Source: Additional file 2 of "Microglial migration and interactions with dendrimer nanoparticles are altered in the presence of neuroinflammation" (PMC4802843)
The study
The authors culture 350-µm whole-hemisphere brain slices from newborn rabbits, either healthy or exposed to E. coli endotoxin in the uterus at gestational day 28 (a model of cerebral palsy, CP), and study how microglia, the brain's resident immune cells, behave and interact with dendrimer nanoparticles.

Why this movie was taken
It is the live record of microglia in both kinds of slice. Microglia are stained with fluorescent tomato lectin (DyLight 594), shown as white on black. Slices were kept overnight before imaging, then filmed in the periventricular region with a 20× confocal tile scan at 37 °C; frames are maximum projections of a 50–80 µm Z-stack. The file opens with the slice labelled "endotoxin rabbit brain" (CP) and ends with the one labelled "healthy rabbit brain"; they seem to be shown one after the other. Each was recorded for about 6 h, one image every 15 min; no clock is printed. Scale bar 100 µm. The yellow arrows are not explained.

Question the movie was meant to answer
How do microglia move within the slice over several hours, and does this differ between endotoxin-exposed and healthy animals?

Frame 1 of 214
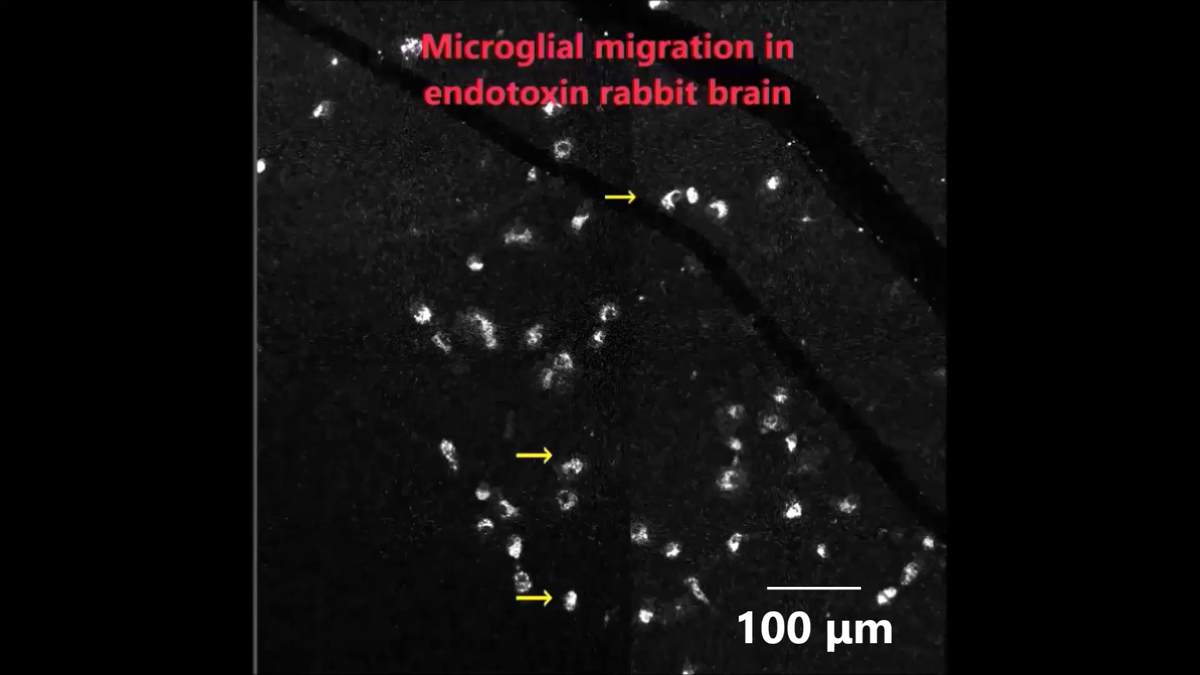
Microglia, the brain's resident macrophages, are being filmed in living periventricular tissue from a newborn rabbit exposed to endotoxin before birth. Tomato lectin reports them by binding sugar chains on their surface and in internal membranes; it can also label vessel walls, though no clear vessel network shows here. In healthy mature brain, microglia typically hold their somata nearly still and survey with fine, branching processes. Injury or inflammatory signals can make them retract those processes, round up, engulf material and crawl by actin-driven protrusion. In newborns, some amoeboid microglia around the ventricles are normal, so shape alone does not prove an endotoxin effect. The experiment asks whether the cell bodies travel over about six hours, and whether exposure changes that.

At the start, most labelled cells look amoeboid: compact bodies roughly 15–25 µm across, with few resolvable branches. Several are rings or crescents around an unlabelled centre, probably the nucleus or a large phagocytic vacuole. A few are elongated, which may mean they are polarised for crawling. The cells are unevenly spread, with loose groups on one side of a narrow unlabelled band, possibly a cleft or ventricular space, and three bright neighbours across it. Slicing itself can activate microglia, and motility cannot yet be judged.

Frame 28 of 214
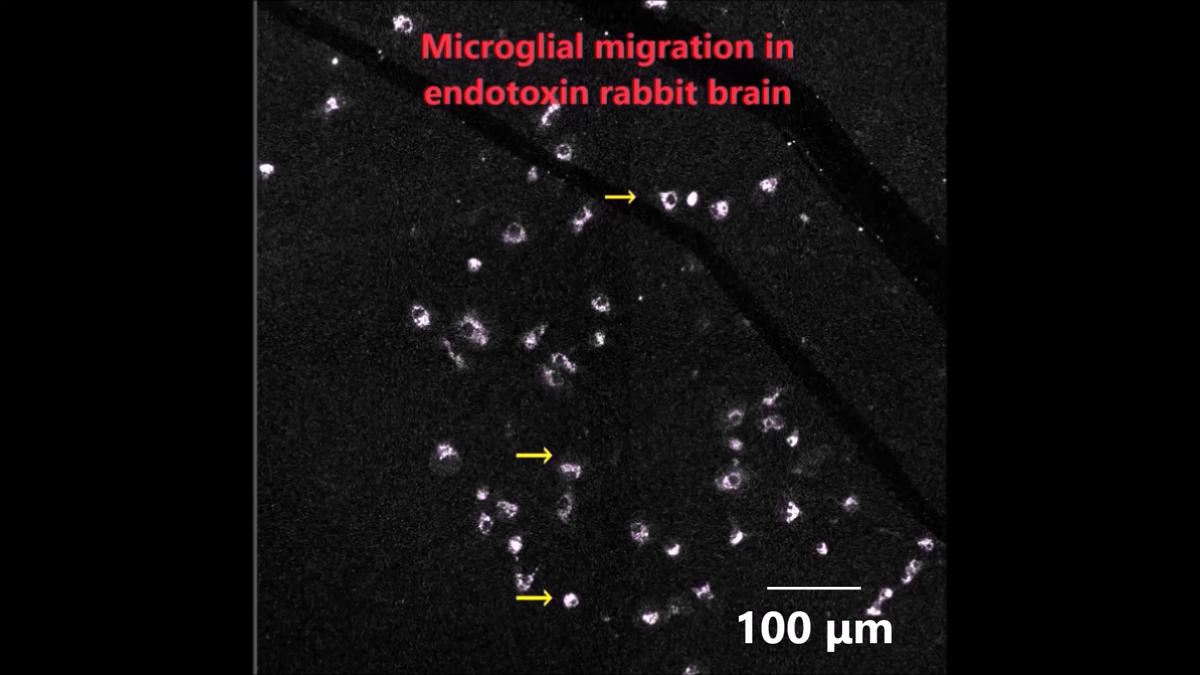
The amoeboid microglia are remodelling constantly, but over this first stretch most jostle in place and only a few travel. One cell near the top left moves roughly 25 µm, about a body width or more, and a neighbour to its lower left about 10 µm. The band edges and small fixed specks stay put, so these are real cell movements rather than slice drift.

Elsewhere the cell bodies change shape. A slender cell in the central group lengthens, shortens and lengthens again, which suggests protrusion and retraction, probably actin-driven, without sustained traction. The crescent cell beside the upper arrow becomes a ring, while its compact neighbour barely moves. That could be cytoplasm shifting around the nucleus, a vacuole, or the cell turning in the projection; engulfment is not shown. Cells move in different directions, so nothing yet suggests a shared attractant, and no healthy comparison has appeared.

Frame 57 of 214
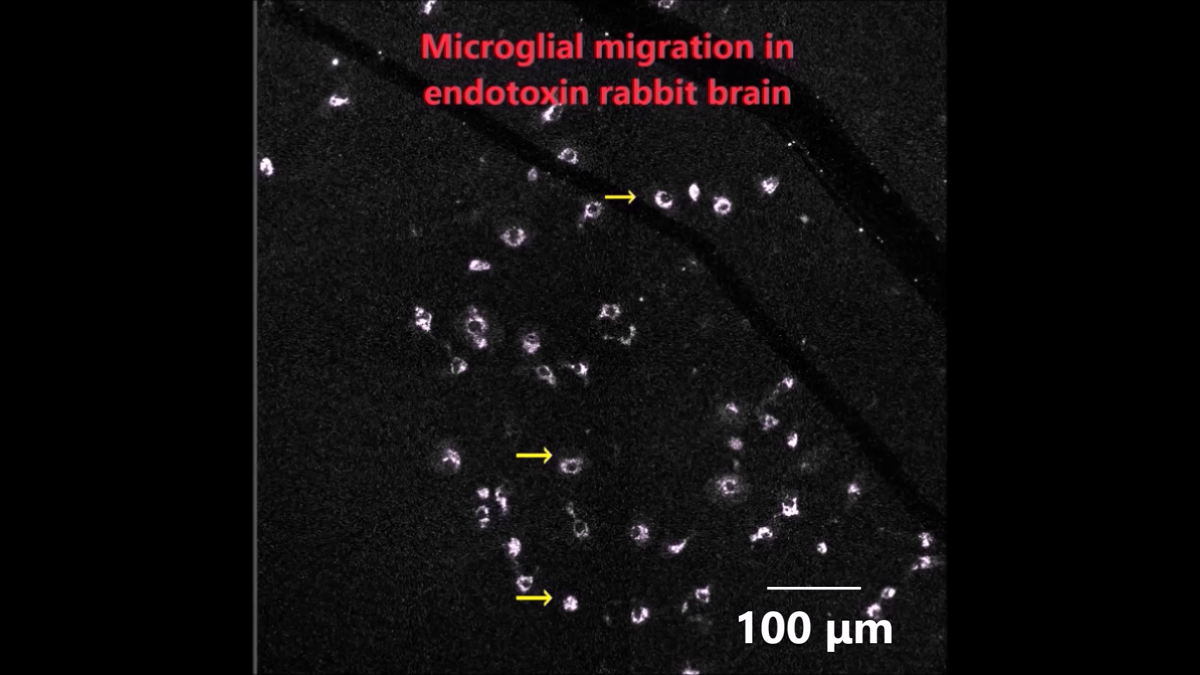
Several more microglia now translocate their cell bodies, and they do so in bursts: a cell holds its place while its shape shifts, then moves abruptly. The faint cell below the middle arrow stays put for most of the interval, then its soma ends up about 30 µm away with a thin process left behind. In the cluster nearest the band, one cell advances 25 to 30 µm to its margin, also trailing a process, while the cell just short of the upper arrow edges about 15 µm the same way. This sequence fits amoeboid crawling, with the front gripping and the rear released late, probably by actomyosin contraction, which lectin does not show.

In the central group, one cell of a touching pair moves off about 20 µm while its partner shifts little, so that contact was temporary. A compact cell nearby opens into a thin outline as it moves about 30 µm. The traveller near the top left keeps heading for the edge of the field but veers sideways, so its direction persists only partly. Toward the lower right, a cell that had stayed near its place moves off by about 25 µm.

Yet all the cells beside the arrows remain nearly in place, and headings still differ. Motility is uneven, without an evident common target.

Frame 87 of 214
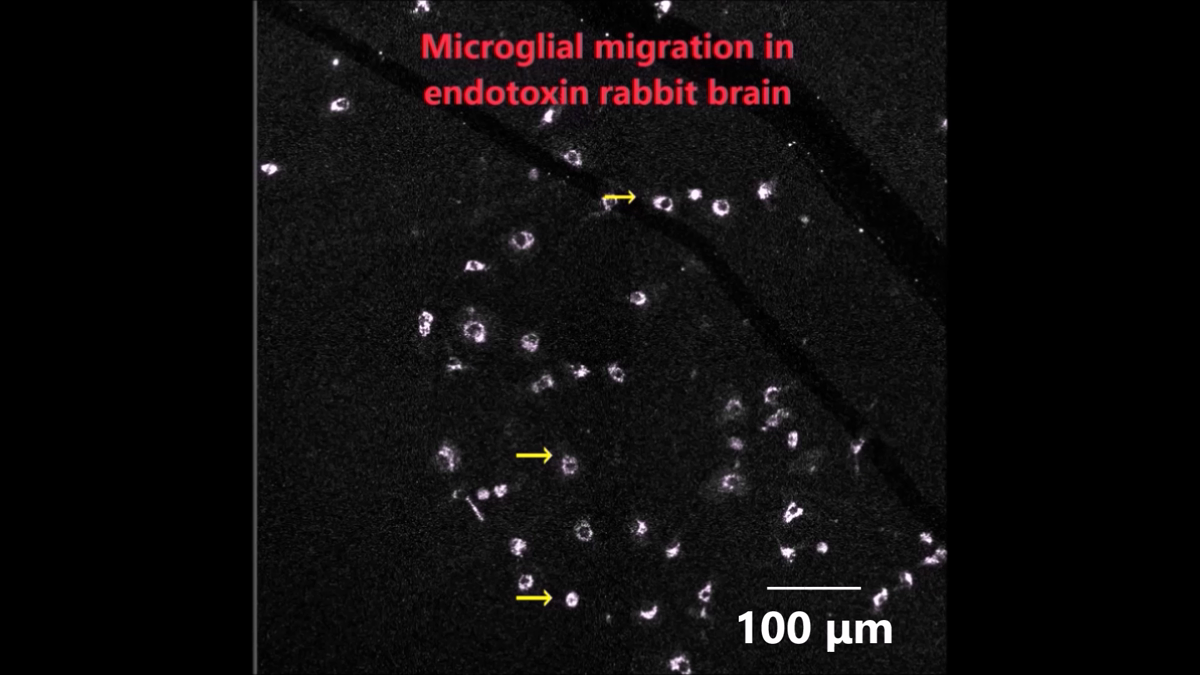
The microglia keep crawling in bursts, and the completed steps now show how. The faint cell below the middle arrow stays put while the process it left behind thins and disappears, so the rear was reeled in after the soma had advanced, which supports late rear release.

At the lower right, a cell advances about 20 µm, pauses, then jumps about 25 µm to the narrow band between two images 15 min apart, trailing a process. That burst is near 100 µm/h, whereas the larger net displacements in this 1.75 h average only about 20 to 25 µm/h. The cell just short of the upper arrow also reaches the band edge, after about 20 µm. By contrast, the cluster cell that had reached the band's margin withdraws by about 20 µm, so arrival there is not a commitment to stay.

The central pair separates, one going about 40 µm away from the band and the other about 35 µm on a widely diverging path, which argues against one shared attractant; contact repulsion is possible. Another lower-right cell goes on migrating by about 35 µm.

In the left cluster, one cell gives way to a straight strand about 25 µm long, probably a stretched process. The arrowed cells and the upper-left traveller hardly shift, so motility remains intermittent and varies between cells.

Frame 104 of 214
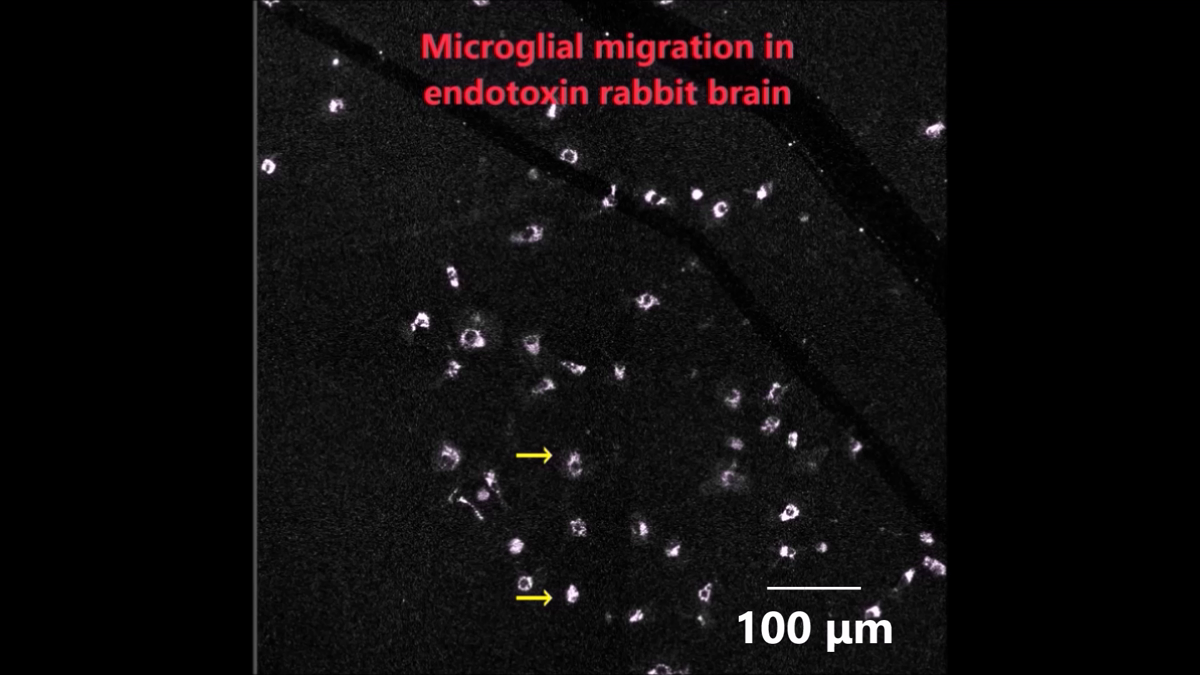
The microglia are still crawling, and this stretch includes the fastest sustained journey in this slice. The upper-left traveller, parked at the top edge of the field, stretches and then runs about 60 µm along it in roughly 1 h.

Protrusion and translocation are separable. At the left margin of the central group, a cell extends to nearly 45 µm and contracts back almost in place, whereas its neighbour nearer the band holds still, lengthens and then moves about 25 µm. Probably only protrusions that gain firm adhesion pull the soma along.

In the left cluster, the strand bends and branches, which supports a living process rather than debris, while an adjacent cell shifts about 15 µm and sends out thin processes of its own.

At the band, the lower cell has largely withdrawn its tail and stays at the margin. The upper arrival also keeps its soma at the near edge but sends a process into the dark gap that apparently reaches the far side. The gap therefore does not stop protrusion, though no cell body has crossed; little adhesive substrate or a short recording could explain that. The crescent cell beside the upper arrow also shifts about 12 µm, so even arrowed cells are not completely fixed.

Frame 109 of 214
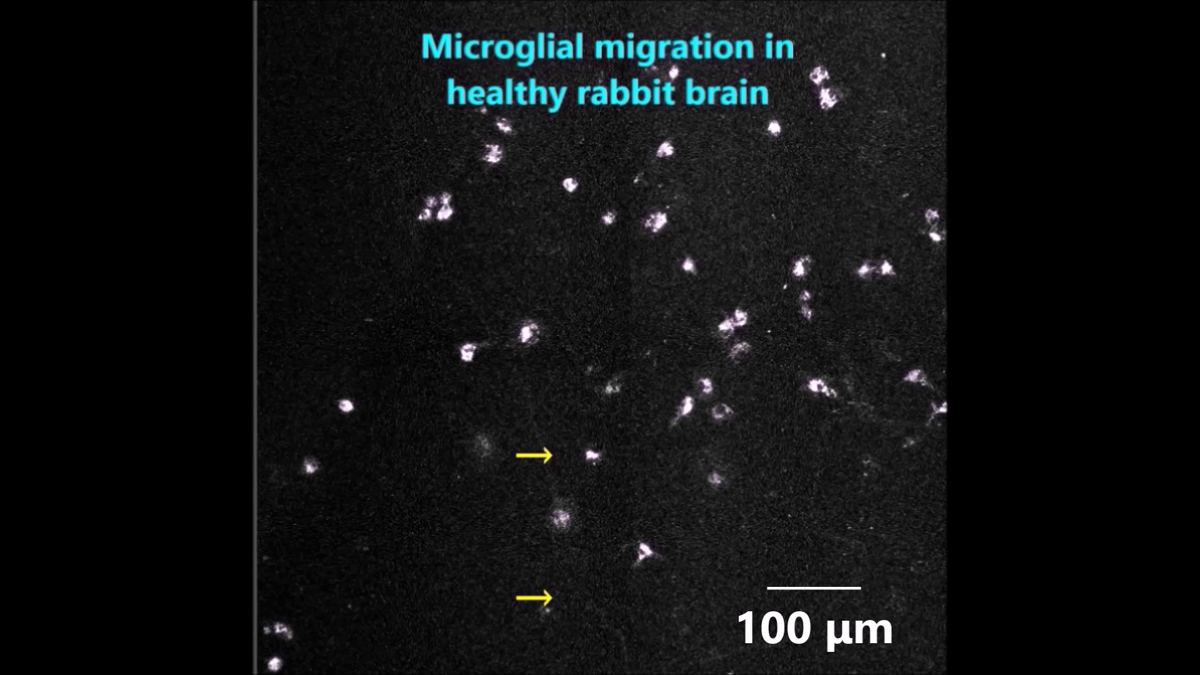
The microglia now on view belong to a different animal: the film has cut from the endotoxin-exposed slice to the healthy one, so no cell can be followed across the change and none of the difference is a response over time. The exposed recording ended on the image already described, its twenty-fifth, which at one image per 15 min makes six hours.

Healthy microglia also start mostly compact, about 15–25 µm across, so rounded shape alone does not separate the groups here. Normal newborn immaturity, slicing and overnight culture could all contribute. Fewer cells form clear open rings; a triangular cell below the centre and several toward the right bear short processes, so some are polarised or partly branched. Several sit in pairs or clusters, which could be contact, recent division or overlap in the projection. This field lacks the unlabelled bands, so its location may differ too. Whether these cells travel less must come from the next frames.

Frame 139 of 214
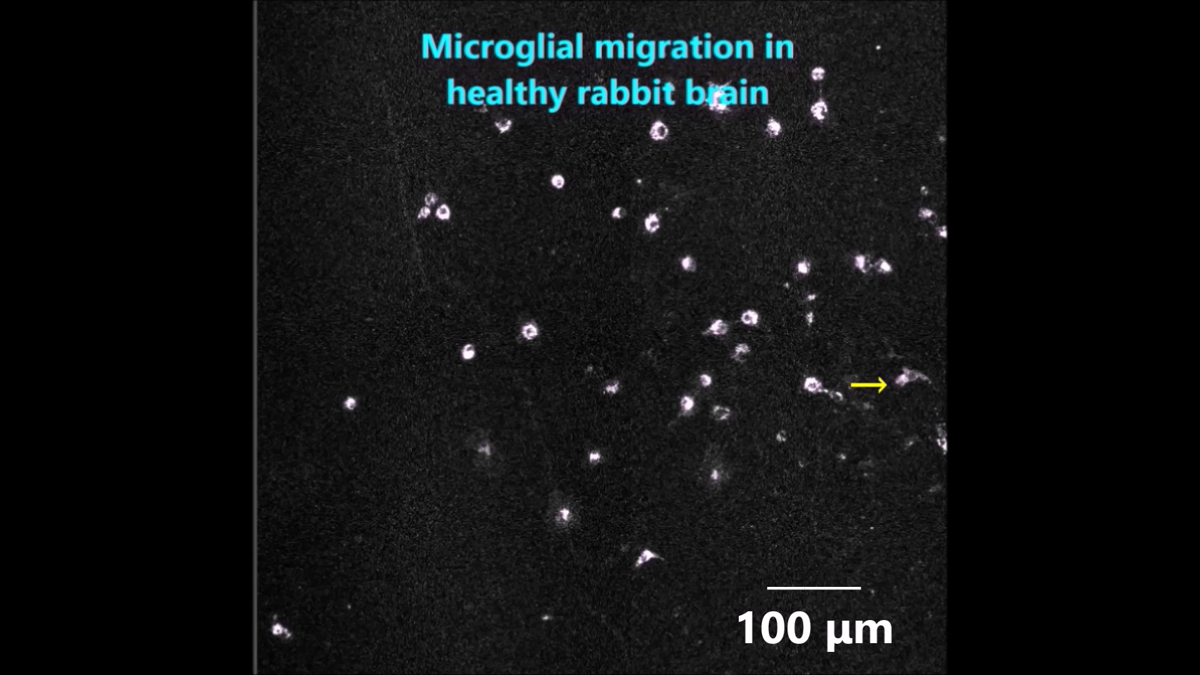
Healthy microglia are motile too, but over this stretch, about 2.25 h, most hold their position while changing shape and only a few travel. The clearest traveller, at the top edge, ends about 55 µm away, after turning. It steps sideways in bursts, one of about 30 µm between two images, then reverses partly downward, with a thin process left pointing the other way that mostly shortens once the soma settles. That repeats the exposed slice's pattern of soma advance and late retraction, so the crawling machinery appears shared.

Smaller moves include a roughly 20 µm early step by a cell just below it, and two touching cells that part early by about 15 µm, so this contact too was temporary. The triangular cell reshapes without travelling. Several compact cells now show open rings, so my earlier contrast in ring shape no longer holds, though focus may contribute. A few cells fade out, probably by leaving the imaged depth; death is not shown.

Tracked cells shift about 2 µm per 15 min on average, against nearly 3 µm in the exposed slice over its first 2.25 h. Both values are close to the jitter of a changing outline, so healthy cells are no more motile at this stage.

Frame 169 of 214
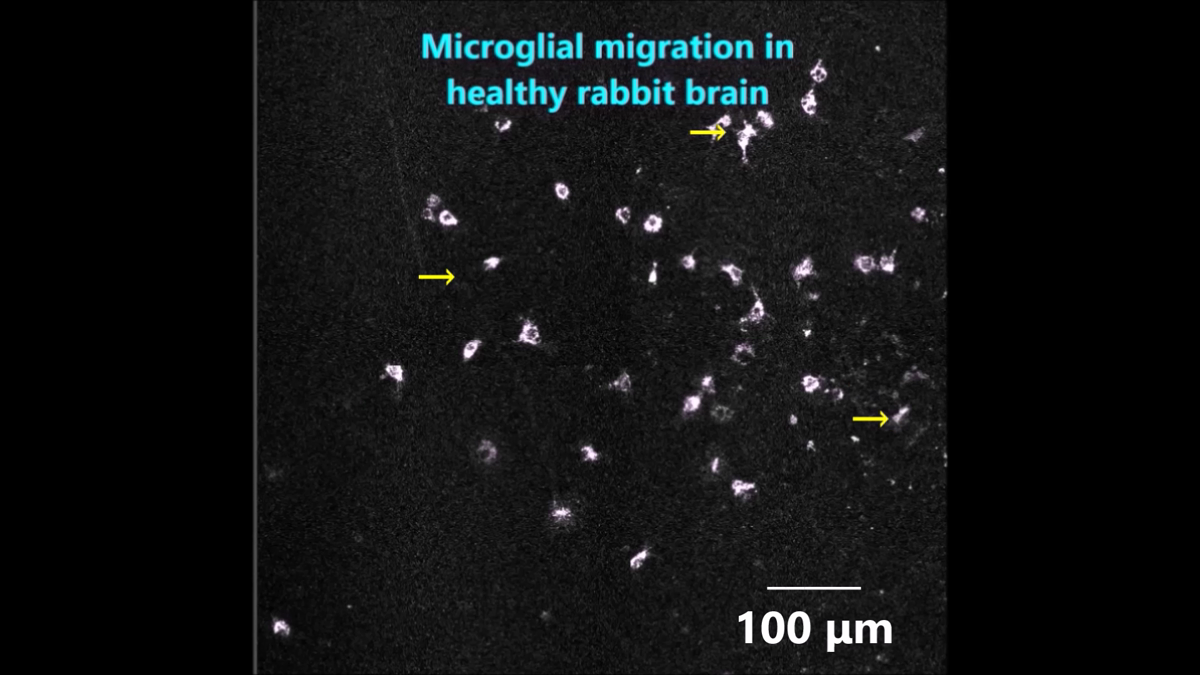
The healthy microglia have become much more mobile: over this 1.75 h the mean shift of tracked cells climbs from about 2 to about 6 µm per 15 min, so the early quiet was not a fixed property of this slice. At the top, the earlier traveller moves down and sideways by about 50 µm while a rounded neighbour stretches and then moves about 60 µm toward it. Together with a third cell that barely shifts, they end as a close cluster. A local cue or contact attraction could explain this, but so could chance.

Movement still comes in bursts. The far-left cell holds, elongates, then covers most of its roughly 55 µm late on. Beside the left arrow, a cell emerges as a thin sliver on a faint, thin lectin-labelled line, possibly a small vessel or fibre, then rounds up and travels about 80 µm away from it. In the central pair, one cell extends a process in place, while the other elongates and travels about 60 µm over the last few images. The right-arrowed cell moves about 40 µm.

More cells bear short processes, yet the left trio and triangular cell stay put, so protrusion still does not guarantee translocation. Small bright specks also multiply on the right side of the field, perhaps cell fragments.

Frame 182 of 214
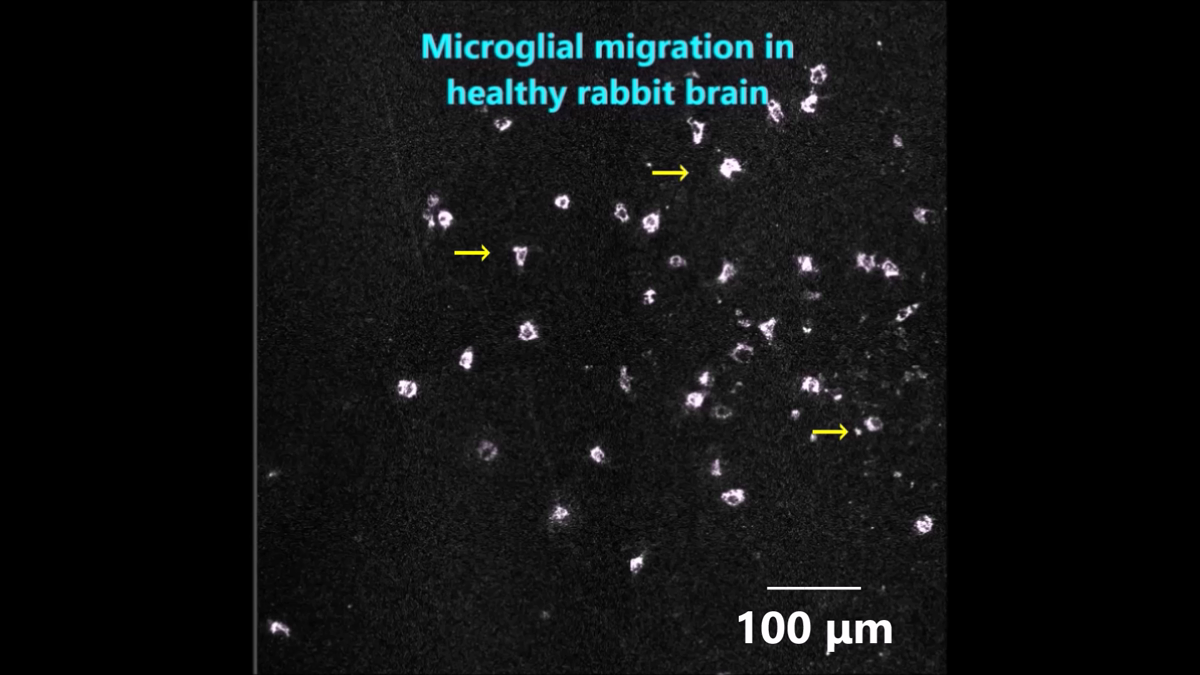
The healthy microglia keep migrating, and the cluster near the top breaks up, which weakens my idea of a lasting attraction there. Its central cell moves about 35 µm away, the other two shift about 25 and 15 µm on diverging paths, so the contact was temporary.

That central cell shows the crawling order well: a process points ahead, the soma follows it, a thin process is left behind, then that disappears. This supports leading protrusion, soma advance and late rear release, probably driven by actomyosin. The cells beside the other two arrows also travel about 30 µm each, in nearly opposite directions, so no shared heading emerges.

Right of centre, another cell stretches into a rod over 40 µm long, then contracts almost in place, so protrusion can fail to relocate the soma here too. At the far left, a second cell appears beside the resident one and then vanishes, probably crossing the imaged depth; division is not shown.

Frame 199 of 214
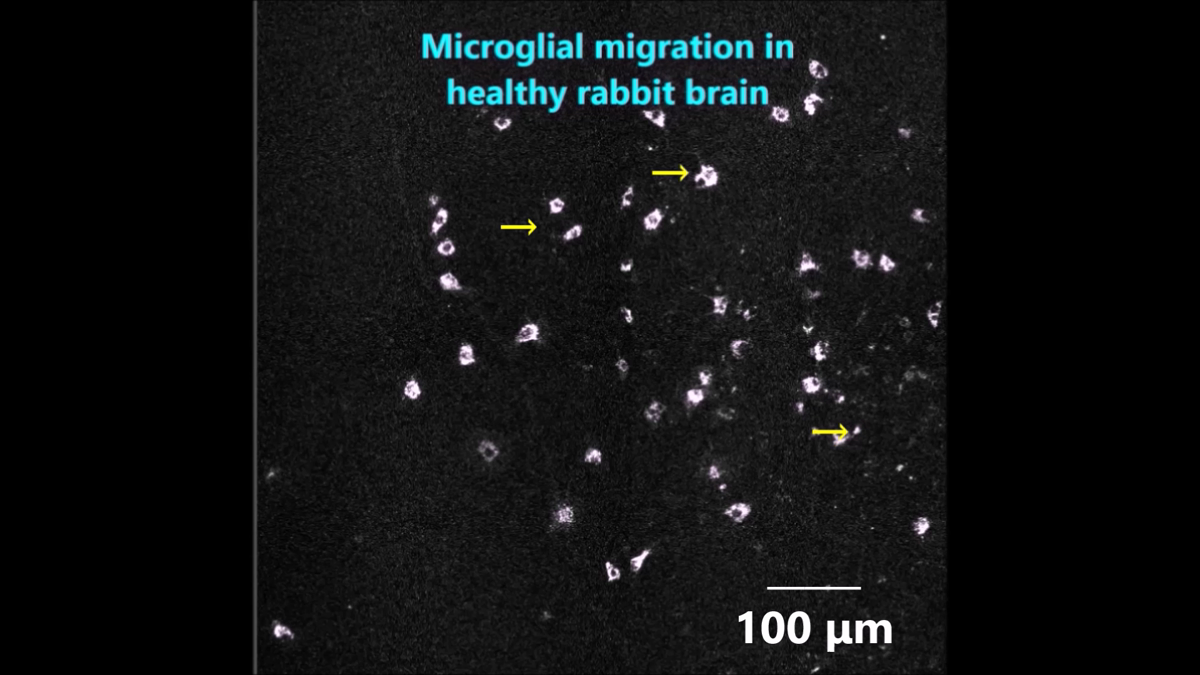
The healthy microglia are still crawling quickly, and the left-arrowed cell makes the fastest move so far. It leaves its place, appears about 40 µm away at the next image, then about 50 µm further in a new direction, and settles beside a compact neighbour that hardly moves. The relocated arrow supports this identity, though the gaps leave it uncertain. Over those two steps it would reach about 180 µm/h, so hourly averages understate bursts.

Persistence varies: a cell near the top drifts about 45 µm one way, whereas the upper-arrowed cell stretches between two ends, follows one about 35 µm, then partly reverses. Its front and rear are probably competing for adhesion before one wins. The right-arrowed cell keeps its earlier heading more steadily.

At the left, a chain forms below the resident trio. One cell appears between two images, either new from another depth or a trio member stepping about 30 µm; another comes back into view and travels about 55 µm to join. The chain lies within about 25 µm of the faint thin line seen earlier, possibly a vessel or fibre, but the joining cell approaches the line rather than following it, so guidance is not shown.

Specks on the right drift slowly together, while neighbouring cell bodies stay put or move the opposite way, so that drift does not explain the crawling.

